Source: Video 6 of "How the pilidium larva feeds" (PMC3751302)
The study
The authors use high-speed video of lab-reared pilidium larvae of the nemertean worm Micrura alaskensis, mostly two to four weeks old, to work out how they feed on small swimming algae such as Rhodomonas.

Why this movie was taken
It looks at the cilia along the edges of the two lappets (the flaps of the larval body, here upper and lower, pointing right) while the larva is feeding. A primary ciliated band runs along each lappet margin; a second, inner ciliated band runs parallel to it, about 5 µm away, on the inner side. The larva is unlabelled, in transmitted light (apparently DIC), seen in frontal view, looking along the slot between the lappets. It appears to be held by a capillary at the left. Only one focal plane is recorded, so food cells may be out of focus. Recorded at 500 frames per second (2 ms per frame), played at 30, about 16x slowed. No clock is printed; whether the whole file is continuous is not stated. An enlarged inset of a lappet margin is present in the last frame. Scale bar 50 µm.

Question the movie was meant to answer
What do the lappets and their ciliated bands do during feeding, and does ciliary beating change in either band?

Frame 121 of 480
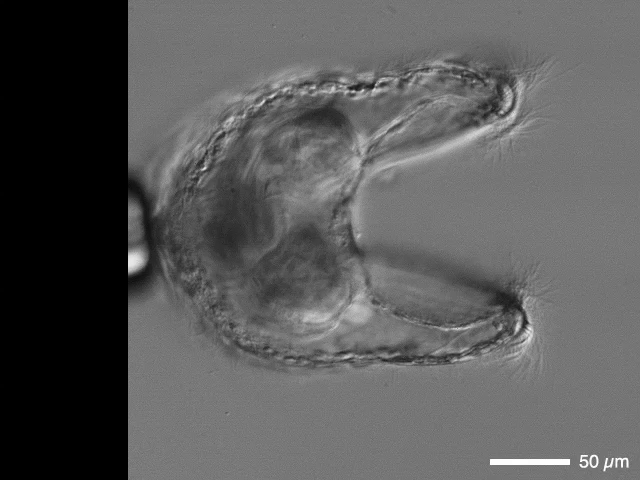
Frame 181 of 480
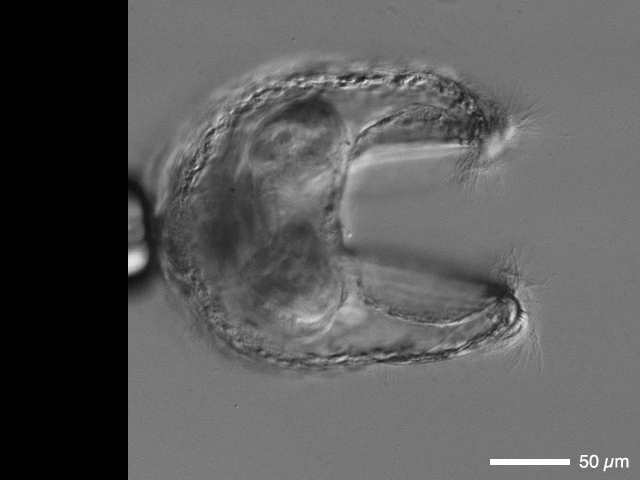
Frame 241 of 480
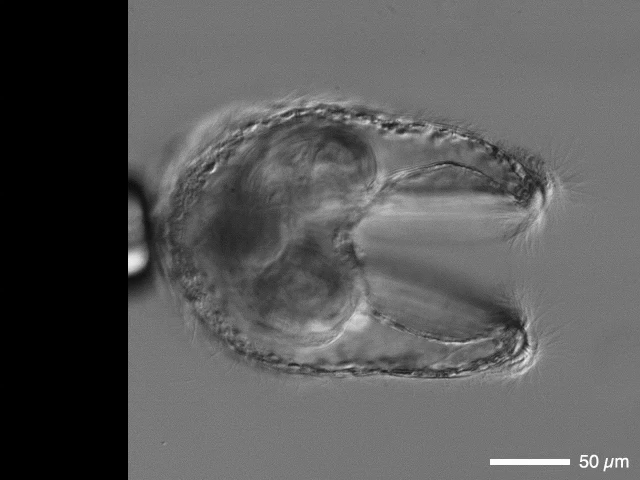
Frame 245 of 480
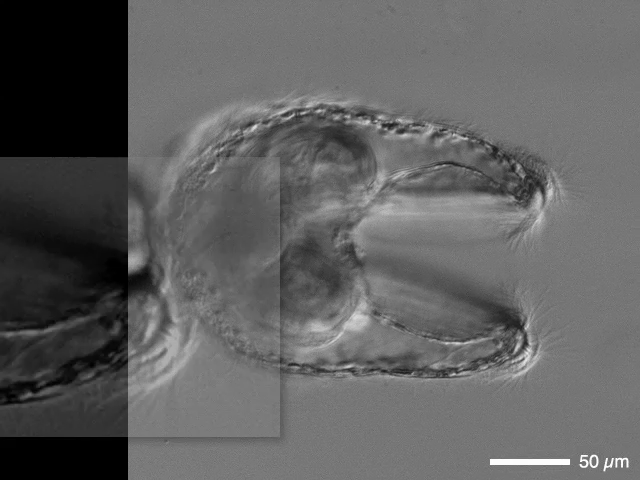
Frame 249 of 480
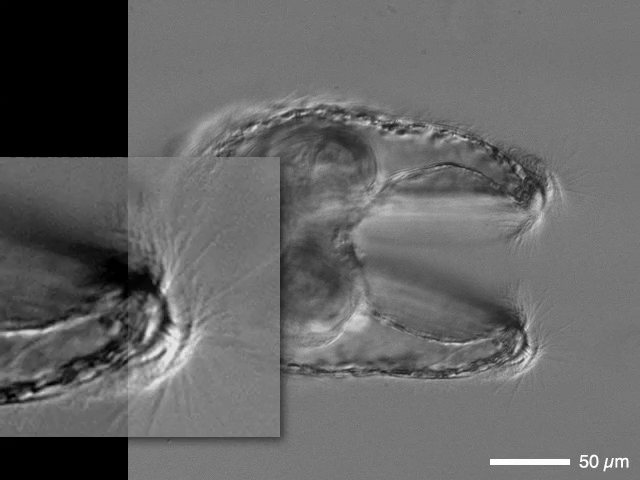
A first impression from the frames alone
Opening is fast and large, closing slower and only partial: a non-reciprocal stroke that could keep the inhaled water. The upper tip swings out nearly 60 µm in about 55 ms, comes back only some 20 µm in about 50 ms, and then holds. With a tip speed near 2 mm/s and this length, the Reynolds number in seawater is roughly 0.1, so viscous forces dominate. Under those conditions an exact return would largely undo the inflow whatever its speed. Keeping the vestibule enlarged for over 100 ms, with cilia switched, could therefore matter more to retention than the quickness of opening.

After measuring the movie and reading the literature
Larval gulp: tips open first, base later
In two filmed gulps by worm larvae, the flap tips flew open and then came back while the space at the base of the flaps widened later and was still wider than at rest when the clip ended; whether this helps keep the captured cell in was not tested.

What cannot be decided comes first: with one focal plane, no flow tracers and no manipulation, these movies do not test whether lappet shape keeps the swallowed water in.

The motion itself is real. The upper lappet's tip travels 63 µm, peaking at 2.1 mm/s, returns 23 µm at no more than 0.8 mm/s, and stays out for the last 180 ms. The return is slower in speed, but its 10-90% duration is shorter (32 against 42 ms). Frames 241-480 replay the same event, so there is one gulp, and its recovery is not shown.

The first reader watched one tip. The lower lappet swings inward about 20 µm, so the tip gap goes 84.5 to 145.8 to 102.4 µm and keeps only 29% of its widening. What stays open is the base: 69, 80, then 92 µm. For the same tip gap the base is wider on closing than on opening, so the stroke is a loop. The clear space in the plane peaks 54 ms after the tip gap and keeps 63% of its gain, which also means it loses 37%; a cruder polygon keeps about half.

A faint out-of-focus blob, probably the captured cell, moves about 90 µm inward in frames 90-128, continuing after the tips begin to approach. It is lost before the main upper-tip return.

Three gulps in other movies were measured. By tip gap all three open more quickly than they narrow, but none clearly holds a wide tip gap: Video 5 is still narrowing, and Video 4 clip C and Video 7 return to or below rest. In clip C the cell remains visible as the tips close, and outer width peaks up to 56 ms later at the base than at the tip. Basal width is then already declining, and the outer outline is not the lumen. So the tip-first, base-later sequence rests on 2 of 2 gulps where the base was measured, out of 4.

At Re near 0.2 (inference) a retraced stroke would largely undo itself, so the reader's physics is sound. Partial tip return seems unnecessary for retention; delayed base expansion is a candidate, but the ciliary fence and draught favoured by the authors may suffice. They also report larvae losing a first cell while gulping a second.

The paper reports gulping and suction, and Fig 2C pictures the closed, bowed state; I found no timing sequence or reversibility argument. The nearest opened precedent is larval-fish suction, with front-to-back expansion and prey loss on closing. This is a new case of a known kind.

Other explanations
1. First reader's version: retention depends on keeping the tips partly open. About 0.1. For: the upper tip here stays 40 µm out. Against: in S4 clip C the tip gap falls below rest with the cell visible inside; in S7 it goes 67 -> 105 (frame 141) -> 65 (241) -> 54 µm (501), though the S7 cell is not visible after about frame 131.
2. Cilia do the retaining (inner band beats out and forms a fence, primary band pauses, buccal ridges draw inward); lappet shape is incidental. About 0.45. For: authors' explanation, Fig 5B-D and text; they doubt that lappets can pressurize the water. Against: nothing decisive; the cell is already about 90 µm in within 76 ms, and both can act together.
3. Out-of-plane motion or pose shift creates the loop. About 0.15 to 0.2. For: one focal plane, curved lappets, wall going in and out of focus, small body motion. Against: relative distances and lumen area agree in sign, and a tip-to-base delay appears in a second recording at low magnification.
4. Splice artefact: rejected for the event; only frames 241-480 are a replay.

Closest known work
Nearest opened paper: PMC7240303 (keyword passages). Same: small suction feeders lose water and prey as the mouth closes; the model uses an anterior-to-posterior wave of buccal expansion and stresses moving prey deeper before closure. Differs: fish mouth with gills, Re 1-100, no cilia. It cites Bishop 2008 for the wave (not opened). Left as new: a tip-to-base delay in a ciliated invertebrate larva's gulp at Re about 0.2, in two gulps.
PMC3751302 (source, opened): same gulps, no kinematic sequence found.
PMC4017827 (opened, keyword search): pilidium growth; returned passages name lappets only anatomically.
PMC9626256 and PMC12511344 (abstracts only): larval clownfish ram and suction; front-to-back head expansion waves in cichlids.
Actinotroch hood gulping is cited in the source; those papers were not found. C. elegans pharyngeal transport is a recalled lead; the search gave no usable paper.

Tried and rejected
Treating frames 241-480 as a second event: rejected, replay. Upper-tip displacement as a proxy for opening: misleading, because the lower lappet moves in. Polygon versus segmented lumen: the retained gain differs (about half versus 63%), so it depends on method. Following the cell through frames 130-150: not separable from the bright fold. Bulk flow: no other usable tracer. S5 and S7 tip tracks move in whole-pixel steps, so slow drift may be missed. Base points in S5 were tracked but distances not quantified. S4 clip D and S8 viewed, not tracked. No calls remained to close these gaps.

